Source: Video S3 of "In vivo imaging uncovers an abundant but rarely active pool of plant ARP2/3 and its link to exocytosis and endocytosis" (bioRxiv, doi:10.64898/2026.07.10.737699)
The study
The authors image tagged subunits of ARP2/3, which nucleates branched actin, and of its activator WAVE/SCAR in living Arabidopsis thaliana epidermal cells, and examine their relation to the cytoskeleton and membrane trafficking.

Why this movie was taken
It is part of the basic description of where the tagged subunits are in the cell cortex; companion movies show the ARP2/3 subunits ARPC2 and ARPC5. Filmed here is a hypocotyl epidermal cell of a 5-day-old seedling, a nap1 mutant carrying NAP1-GFP under its own promoter (pNAP1::NAP1-GFP). NAP1 is a WAVE/SCAR subunit. Single greyscale panel: brighter means more GFP signal. Imaged by variable angle epifluorescence microscopy (VAEM), which lights only a layer near the outer cell surface, so signal can change if something moves in or out of that layer. No drug treatment is stated. Exposure 400 ms; 196 frames; printed clock (mm:ss) runs from 00:00 to 01:18, so about 0.4 s per frame. Scale bar 5 µm. Brightness and contrast were adjusted.

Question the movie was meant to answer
How is NAP1-GFP distributed in the cortical cytoplasm, and how, if at all, does that change over time?

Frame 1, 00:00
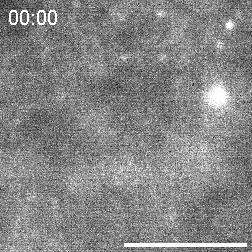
In this hypocotyl epidermal cell, a thin layer of cytoplasm lies between the vacuole and the outer plasma membrane, holding cortical actin, microtubules, ER and passing organelles. NAP1 is a structural subunit of the pentameric WAVE/SCAR complex, which in other work is known to be switched on by ROP GTPases so that SCAR can activate ARP2/3 and start new actin branches. Because NAP1-GFP replaces the missing protein under its own promoter, its signal should report the complex at near-native levels, though GFP alone cannot distinguish active from inactive complex or free NAP1. The movie asks whether NAP1 stays dispersed or gathers at particular cortical sites, and how long those sites last.

At the start, NAP1 seems to exist in at least two pools. A weak, uneven haze probably represents diffuse cytosolic protein, patchy where cytoplasm thickness varies. Against it stand a few faint, near diffraction-limited puncta, a brighter one about 0.4 µm across, and one far brighter body of roughly 1 µm, clipped at the display maximum. That body is much too large for a single complex. A peroxisome is the leading candidate: companion confocal movies of a NAP1 reporter in cotyledon cells mark peroxisomes with NAP1, and the ARP2/3 subunit ARPC3 has been seen there occasionally too (PMC9616901). A cytoplasmic condensate such as a processing body, whose DCP1 binds SCAR-WAVE (PMC10152145), an aggregate or an autofluorescent organelle remain possible. One frame cannot separate these, nor show whether anything moves or exchanges protein.

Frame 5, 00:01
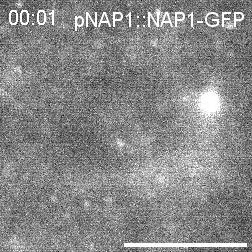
NAP1 now separates by behaviour as well as brightness. The large body travels about 0.4 µm in 1.6 s, most of it in a short run near 0.4 µm/s followed by near arrest. The smaller bright punctum stays in place, so the sample is not simply drifting. Such stop-and-go motion suits a body carried by moving cytoplasm or attached to an organelle on myosin-driven actin, but does not show what the body is.

The small punctum dims but remains visible, suggesting a cortically anchored site that is losing NAP1 or leaving the illuminated layer. The faint puncta turn over much faster: those in the current frame cannot be matched to the starting ones, and most seem to last only one or two exposures. They may be mobile NAP1 assemblies passing through the layer or brief attachments to the cortex; 0.4 s sampling cannot separate these. The haze also shifts, with a brighter patch reshaping below the large body, probably as streaming cytoplasm redistributes soluble NAP1.

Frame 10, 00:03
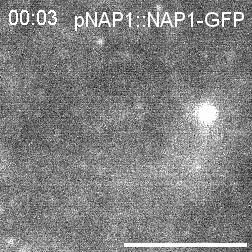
NAP1 is now gathering at discrete cortical sites and leaving them within a second or two. Two puncta about 2.2 µm apart brighten near the upper edge of the imaged cortex. One stays in place through four exposures and disappears before the fifth; the other flickers but is still present. A third, beside them, persists throughout. This corrects my earlier emphasis on one- or two-exposure flashes: some puncta dwell for at least 1-2 s, while others, including one left of the large body, appear in a single exposure. Nearly fixed positions favour brief attachment to the membrane or cortical cytoskeleton over streaming past. Loss could mean NAP1 release, bleaching or departure from the lit layer.

The earlier bright central punctum shifts about 0.2 µm as it fades, then is lost, so it was not firmly anchored. The large body creeps another 0.4 µm, mostly early on, without visibly shedding or collecting puncta. The haze beneath it swells and thins, probably with cytoplasmic movement.

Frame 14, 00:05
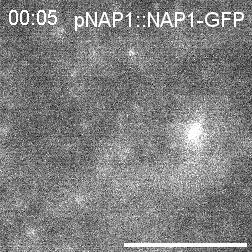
The cell's cytoplasm appears to be carrying the large body off while some NAP1 puncta nearby hold their ground. The body barely moves at first, then accelerates, covering about 1 µm in all and about half of that in the last 0.4 s (over 1 µm/s). That burst suits myosin-driven transport or streaming. Its outline narrows sharply as it sets off and partly recovers by the next exposure, so a brief tilt, depth change or blur during the run is likelier than loss of NAP1.

Meanwhile, a faint punctum between the body and the cell centre brightens, holds position within about 0.1 µm, and is almost gone by the end. Staying put for about 1-1.5 s beside moving cytoplasm strengthens the case for brief cortical anchoring. One of the upper puncta fades near its original site, while another flickers on at the upper edge. Several others last a single exposure, and a new one appears above the body only now. The haze shifts into a broader band beneath the body, more like cytoplasmic flow than recruitment.

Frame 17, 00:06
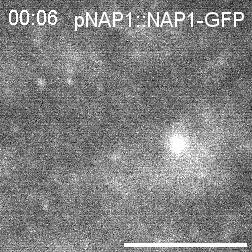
The large body is still being carried through the cortical cytoplasm, now in a short run followed by a near stop. It covers about 0.4 µm in each of the first two intervals (roughly 1 µm/s), then only about 0.1 µm, staying bright and becoming rounder as it halts. It therefore remains within the lit layer through the run. Start-and-stop transport on actin remains likely.

NAP1 puncta keep to their own schedule. One far from the body, at the lower left, stays within about 0.1 µm for three exposures and then fades almost to background. Another, to the body's left, holds for two exposures and disappears, while two new ones appear and persist into the current frame. The bright upper punctum is gone by the next exposure, and one beside the body lasts just one. Fixed positions during nearby transport favour brief cortical attachment, though not proof of ARP2/3 activation.

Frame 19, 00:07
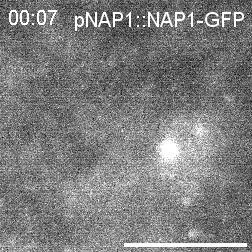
NAP1 leaves some cortical sites while collecting at others, so the pattern is being replaced rather than steadily built up or lost. The two upper-left puncta that had just formed both vanish within 0.4 s. A bright punctum at the lower left then appears for a single exposure. A punctum near the lower edge, by contrast, strengthens and stays within about 0.1 µm over two exposures, and another appears between it and the large body. Such turnover suits brief NAP1 attachment at scattered sites, though small changes in depth could also make puncta blink.

The large body keeps creeping the same way, about 0.3 µm and then 0.2 µm, slower than its earlier runs and still bright. A patch beside it shifts by about 0.3 µm in the last step and broadens, if it is the same structure. It is probably carried in the same moving cytoplasm, so not every nearby punctum is anchored. The surrounding haze also redistributes, again more like flow than recruitment.

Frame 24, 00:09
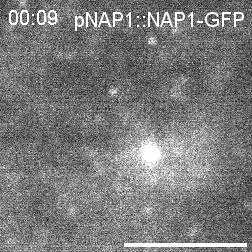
NAP1 appears to be both held at cortical sites and carried through the cytoplasm. A punctum near the lower edge stays within about 0.1 µm for the whole 2 s, fading and flickering but faintly visible at the end. It is among the longest-lived small sites so far, suggesting a cortical anchor where NAP1 is lost gradually, bleaches or shifts in depth. A site to the large body's left brightens over two exposures, then fades almost to background. Two new puncta appear above the body only in the current frame, so their lifetimes are still unknown.

The patch beside the body becomes compact and bright, travels about 0.5 µm in 0.8 s in roughly the body's direction, then disappears into haze. This supports shared transport or streaming. The body creeps on for about 0.75 µm at a steadier 0.4 µm/s, without an obvious burst or arrest. Nearby sites that do not follow it argue against sample drift.

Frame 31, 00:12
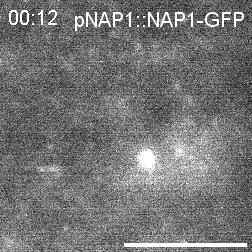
NAP1 keeps turning over at cortical sites while transport of the large body almost stalls. The body creeps only about 0.3 µm in 2.4-2.8 s, well below its recent speed, as if its motor link or local streaming has paused. Of the two puncta that had just appeared above it, one is gone by the next exposure. The other stays within about 0.15 µm for at least four exposures, dims and rebrightens, then disappears. Two more form beyond the body and stay put: one fades to a trace, the other is lost. NAP1 turnover therefore does not depend on the body's movement, which again favours brief cortical attachment.

A new form is a streak nearly 1 µm long, left of the body. It runs through a site where a punctum has already stayed within about 0.15 µm for more than 2 s, dimming and recovering. That makes adjacent attachment sites, or NAP1 along a filament or tubule that includes this site, more likely than one particle crossing the whole length at over 2 µm/s; a single frame cannot decide. A compact patch also brightens in the haze beside the body, from either local clustering or thicker cytoplasm.

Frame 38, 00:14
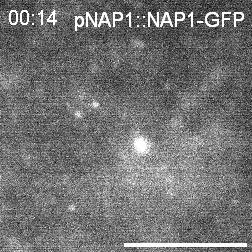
NAP1 is held at several fixed cortical sites while the large body ends its pause. The streak left of the body resolves one exposure later into two puncta about 0.5 µm apart. One marks the site already occupied before the streak and stays there until about 13.6 s, a dwell of roughly 4 s in all, before vanishing within one exposure. This favours neighbouring attachment sites, perhaps along a shared filament or membrane, over one fast-moving particle.

Above and left of the body, a punctum appears and stays within about 0.1 µm for roughly 2 s. A brighter one joins it about 0.8 µm away in the last two exposures. A lower-left punctum also holds through three exposures. NAP1 may be accumulating in local groups, but too few are visible to exclude chance.

The body barely moves for about 2 s, then covers about 0.25 µm in each of the last two intervals (roughly 0.7 µm/s), as if actin-based transport or streaming has resumed. The fixed puncta do not follow. The compact patch beside it fades, brightens again and disperses, more like shifting cytoplasm than stable NAP1 clustering.

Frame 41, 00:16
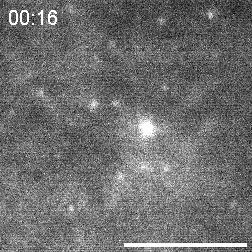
NAP1 now occupies several cortical sites at once, each gaining and losing signal on its own schedule. The brighter member of the pair above and left of the large body stays within about 0.1 µm through all four exposures, while its neighbour fades after the first and is gone by the end. A faint new punctum appears about 0.9 µm to its other side. This weakens my suggestion that NAP1 builds up in local groups, since nearby sites do not change together. The lower-left punctum brightens, then dims in place, bringing its dwell to roughly 2 s. Two sites near the upper edge emerge together and hold for three exposures.

The body travels about 0.7 µm at a steady 0.6 µm/s, consistent with continued actin-based transport or streaming. The patch beside it briefly sharpens, then disperses. Several small spots in the haze behind the body appear only now, so they could be new NAP1 sites or uneven cytoplasm.

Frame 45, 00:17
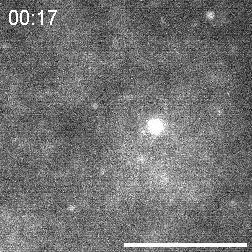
NAP1 now lasts very different times at different cortical sites, and some sites dim and recover in place. Of the two upper-edge puncta that emerged together, one dims sharply by the next exposure but stays faintly detectable, while the other remains bright to the end, a dwell of at least 2.4 s. The lower-left punctum also remains throughout, brightening and dimming. The bright site above and left of the large body nearly disappears, then returns within about 0.1 µm. That could mean renewed NAP1 binding at a retained site, but a small depth shift would look similar, so disappearance need not mean that a site has been dismantled.

A new punctum right of the body holds for four exposures. Behind it, one spot sharpens briefly and is lost, while its two neighbours blur into the haze, so none was a lasting NAP1 site.

The body almost stops, then moves about 0.2 µm in the last 0.4 s, again suggesting intermittent transport. The broadening haze probably reflects moving cytoplasm.

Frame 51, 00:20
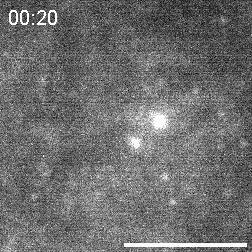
A second bright body has entered the illuminated cortex, probably an organelle or NAP1-rich cluster carried up from slightly deeper cytoplasm. A diffuse patch behind the large body sharpens abruptly within about 0.4 s into a spot about 0.5 µm wide, then stays bright. Rapid local NAP1 clustering is possible, but arrival in the lit layer explains the sudden sharpening more simply. It advances about 0.5 µm in the last 2 s, broadly in the large body's direction, while that body creeps only about 0.3 µm over the interval. Shared flow or tracks are likely, at unequal speeds. This revises my reading of haze there as just uneven cytoplasm.

NAP1 also leaves several sites: the bright upper-edge punctum disappears first, while the lower-left and upper-left ones brighten once before vanishing. The punctum right of the large body flickers but remains within about 0.15 µm, a dwell approaching 4 s, so some cortical sites hold NAP1 longer than most.

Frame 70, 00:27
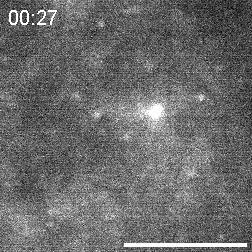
The second body leaves the illuminated layer, while the large body nearly stalls and then moves again. Both bodies are bright until about 22 s. By 24 s the second has spread into a weak patch and the large one has shrunk and dimmed. Simultaneous dimming suggests the cytoplasm holding them moved deeper, more than separate losses of NAP1. The large body recovers within about 1 s, while the second fades into haze by 26 s. As the large body dims, a small satellite shows about 0.5 µm from it. It fades into the body's surrounding haze by 26 s, so docking and chance proximity both remain possible.

The large body shifts only about 0.3 µm until 26 s, then about 0.4 µm in the last second or so, again suggesting intermittent transport.

Among the puncta, one far right of the body holds within about 0.1 µm from 24 to 25 s, then is lost. Another, to its upper left, shifts about 0.25 µm and then nearly stops, suggesting looser anchoring if it is one structure. Several others are visible only now.

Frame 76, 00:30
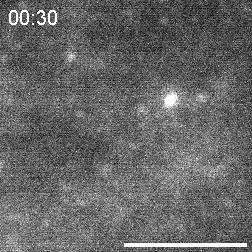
NAP1 is again held at fixed cortical sites, and at least one of them gains signal a second time while the large body moves past. The punctum right of the body drops to a trace within 0.4 s, then is bright again in the current frame within about 0.1 µm of its earlier place. Renewed NAP1 binding at a retained site would explain this, though a small depth change could too.

Below the body, a punctum shifts about 0.3 µm in 0.8 s, flares, then stays within about 0.1 µm before fading to a trace. If it is one structure, NAP1 may have been captured at the cortex after moving.

The body travels about 0.75 µm, slowly at first and about 0.3 µm in the last 0.4 s. A small spot emerges from its trailing haze and stays put as the gap widens from about 1.0 to 1.3 µm. It is therefore not carried along with the body, but could be a cortical site merely uncovered or NAP1 left behind. The bright upper-left punctum appears only now.

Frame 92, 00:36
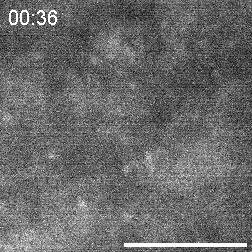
The cell's cytoplasm has carried the large body out of the illuminated cortex, while NAP1 still occupies fixed sites nearer the membrane. The body moves about 0.6 µm by 31 s, already smaller and dimmer, then drops to a faint blur near that spot between one exposure and the next and has not returned by 36 s. Puncta stay sharp meanwhile, so descent fits better than a general focus change. Bleaching is unlikely this fast, though rapid dispersal of a NAP1 cluster cannot be excluded.

At the lower left, a faint NAP1 site brightens by 31 s and is then visible in practically every exposure to 36 s, moving no more than about 0.15 µm. With over 6 s of near-continuous occupancy, this is the longest dwell so far. Near the lower edge, another site holds from about 30.5 to 35.5 s, with one brief dropout, then is lost. A third, near the left margin, is seen in most exposures from 32 s. Several sites therefore hold NAP1 for around 4-5 s, longer than most. The punctum right of the body is gone by 31 s.

A diffuse oblique band several micrometres long forms around 33-34 s and breaks up by 36 s. It is probably a cytoplasmic strand or streaming lane passing just beneath the cortex, rather than NAP1 assembling on a filament.

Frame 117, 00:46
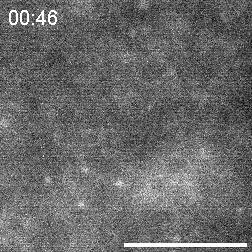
NAP1 stays at one lower-left cortical site while the cytoplasm around it is rearranged. That punctum is sharp until about 39 s, faint and hard to separate from passing haze between 39 and 43 s, then visible in most exposures from about 44 s and compact at 46 s, always within about 0.15 µm of the same point. Its weakest spell begins near 42 s, just when puncta almost vanish across the whole field, with only two or three left against a usual nine or ten. A shared shift in depth or focus therefore explains the gap better than NAP1 leaving and rebinding. The simplest reading is a single membrane or cytoskeletal site that has held NAP1 for about 16 s, although exchange of individual molecules there would not be seen.

A broad oblique band reforms around 38-41 s, fades by 43 s and partly returns by 44 s. This supports a shifting cytoplasmic lane rather than NAP1 building on a filament. A compact spot within it at 38 s is not followed further, so it cannot be identified as the returning large body.

By 46 s, two more NAP1 puncta are bright nearby where none was clear at 44 s; a third lies about 0.2 µm from a faint spot seen at 43 s.

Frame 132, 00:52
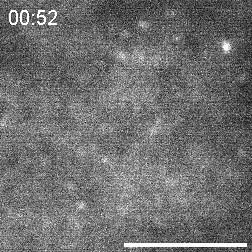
The moving cytoplasm has brought a bright body into the illuminated cortex, while NAP1 is still held at fixed sites. The body is absent at 49 s, appears at the upper right at 50 s and reaches full brightness within about 0.4 s, barely moves until 52 s, then travels about 0.3-0.4 µm inward. Because it comes up already inside the imaged area, arrival from deeper cytoplasm is likelier than entry from the side, and either fits better than NAP1 assembling at the membrane. The body is compact, about 0.4-0.5 µm across, and nothing identifies it as the earlier large body returning.

The long-lived lower-left punctum stays within about 0.15 µm and is visible in most exposures, dimming below the haze only for one exposure at a time. Its occupancy now spans about 22 s, too steady and too precisely placed for chance reappearance. Its three neighbours at 46 s are gone by about 47 s.

Near the upper edge, another site is visible in every exposure from 47 to 52 s, shifting about 0.25 µm once around 50 s. A punctum to its lower right and one below the body last from 50 to 51 s, then vanish. An oblique patch of haze brightens briefly at 49 s, suggesting flow.

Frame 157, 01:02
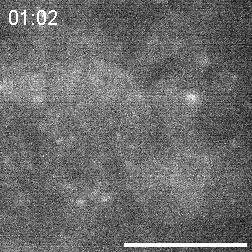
NAP1 remains at the lower-left cortical site while cytoplasm streams beneath it. The punctum is visible in nearly every exposure, merges with broad haze for about a second around 55-56 s, and is clear again from 57 s and bright at 60-62 s, always within about 0.15 µm. Its occupancy now spans about 32 s, far longer than any other small site. A stable membrane or cytoskeletal docking site is increasingly likely, with NAP1 held there or continuously replaced. A second site, in the upper left, is sharp until 54 s, hidden in haze at 55 s, then back within 0.1 µm at 57 s alongside several new puncta.

Puncta weaken together at 55 s, when haze is broad and only three or four remain distinct, and are sparse again at 59 s. Some blinking I read as independent NAP1 turnover may therefore be shared shifts in depth or cytoplasmic thickness.

The bright body dims at 54 s and is gone by 55 s. A similar one appears about 2.5 µm away by 60 s and barely moves; renewed entry of an organelle or cluster is likely, but its identity is unproven.

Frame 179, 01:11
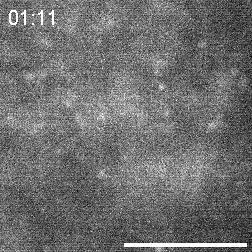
The moving cytoplasm carries the bright body away, while NAP1 is held at fixed sites around its path. The body fluctuates in brightness but stays within about 0.3 µm until about 67.6 s. It then runs about 1.3 µm in 1.6 s (roughly 0.8 µm/s), dimming as it goes, and is lost in the exposure after 69.2 s, probably having moved deeper. A weaker, elongated spot at 71 s lies about 1.8 µm back from where it was last seen and cannot be assumed to be the same body.

Above the body, NAP1 marks two sites roughly 0.6 µm apart. The nearer is visible from 62 to 66 s; the farther appears beside it by 65 s and is seen again within about 0.1 µm from 68 to 71 s. They may share a membrane patch or filament, or be neighbours by chance. Left of the body, a faint punctum at 66 s blurs into haze, then is sharp at 69 and 71 s within about 0.15 µm.

The long-lived lower-left site ends abruptly: still bright at 64.4 s, it drops to background in the next exposure, together with a neighbour about 0.7 µm away that had lasted only two exposures. Puncta elsewhere stay sharp at that moment, and the local haze thins more slowly. Rapid release of NAP1, dismantling of the site or a very local retreat from the lit layer would each fit; a general focus change would not.

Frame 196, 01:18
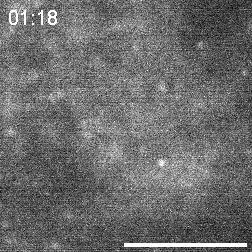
NAP1 is still gathering at fixed cortical sites as the movie ends. In the haze at the lower right, a punctum that was absent at 72 s appears at 73 s and then stays within about 0.1 µm in every exposure for about 5 s, without a steady trend until it brightens in the last two exposures to 78 s. Renewed NAP1 binding at an anchored site fits, though a slight rise into the lit layer could also brighten it, and two exposures cannot show a lasting gain.

About 3 µm above it, a site marked at 71 s is visible in most exposures to 78 s within about 0.15 µm, with dropouts lasting one exposure each. It has therefore probably held NAP1 near-continuously, and the blinking is more likely a fluctuation in signal or depth than repeated departure. Some losses are local: at 75.6 s this site is faint while the lower-right punctum stays sharp.

No large body remains clear. Over the whole movie, NAP1 shows diffuse protein, transported bodies and many short-lived puncta alongside a few long-held cortical sites, without obvious lasting build-up. Whether those sites are active in branching actin cannot be read from GFP alone.

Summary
NAP1, a subunit of the complex that can activate ARP2/3, appears in this cell as diffuse cytosolic haze, small cortical puncta and a few much brighter bodies. Puncta appear and fade throughout. About 70% of detected spots are seen in one exposure only; many others hold position for about 1-3 s, and several for 4-6 s (for example 00:10-00:14, 00:16-00:20, 00:47-00:52, 01:13-01:18). One lower-left site stands apart: it held NAP1 almost continuously for about 35 s, from 00:30 to 01:04, within about 0.15 µm, then went dark in one exposure. Fixed positions favour attachment to the membrane or cortical cytoskeleton.

The large body moved independently of them, about 3 µm by 00:07, then about 1 µm net in another direction by 00:17. Its stop-and-go runs suggest actin-based transport or streaming. Its bright area shrank gradually over the first 20 s, and it was lost abruptly by 00:32. Other bodies came and went, one from 00:50 to 00:54 and one from 01:00 to 01:09, probably by depth change. Shifting haze suggests cytoplasmic flow. The haze dimmed by about a fifth over the first 25 s, probably in part by bleaching. No lasting NAP1 build-up followed, and actin branching was not visible.

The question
Largely answered for this cell. NAP1-GFP is dispersed in the cortical cytoplasm and also concentrated in scattered, mostly stationary puncta whose membership keeps changing. Frames at 00:07, 00:17, 00:36 and 01:18 show largely different sets of puncta; their number fluctuates around nine or ten per exposure with no sustained increase or decline. Most turn over within seconds, but a small minority persist far longer. Larger bodies add a transported fraction of the signal (00:00-00:31, 00:50-01:09).

What ends a punctum is often unclear: release, bleaching and movement out of the lit layer look alike, and near-complete loss of puncta across the field at 00:42 and 00:55 shows depth matters. The end of the lower-left site is an exception, because other puncta stayed sharp. Noise and 0.4 s exposures limit the shortest lifetimes. One cell cannot establish how typical this is.

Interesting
1. Bright mobile bodies, about 0.4-1 µm wide, are most likely peroxisomes: companion confocal movies of a NAP1 reporter mark peroxisomes, and their size and movement fit. Condensates such as processing bodies, which other work links to SCAR-WAVE (PMC10152145), or autofluorescent organelles are not excluded here. Their movement is clear, their identity is not. Add a peroxisome marker and a DCP1 marker, image nap1 seedlings without GFP, bleach a body to test exchange, and depolymerise actin with latrunculin B to test transport.

2. NAP1 stayed at one lower-left site for about 35 s, while most puncta lasted under 2 s. It was detectable in 85% of exposures there, against about 1% at a typical position, and its deepest gaps coincide with field-wide loss of puncta. I am confident in the persistence, not in its cause: stable binding, constant reloading at a docking site, or NAP1 on a docked organelle would look alike. Add plasma membrane, actin, microtubule, peroxisome and ARPC5 markers, and bleach such a site to test exchange.

3. Some puncta formed pairs about 0.5-0.7 µm apart (00:12, 01:04-01:05), as if sharing a filament or membrane patch. Away from the large bodies, however, such spacings are no commoner within a frame than between frames taken many seconds apart, so chance suffices. Measure spacing across many cells, with actin or microtubules imaged alongside, before testing oryzalin or latrunculin B.

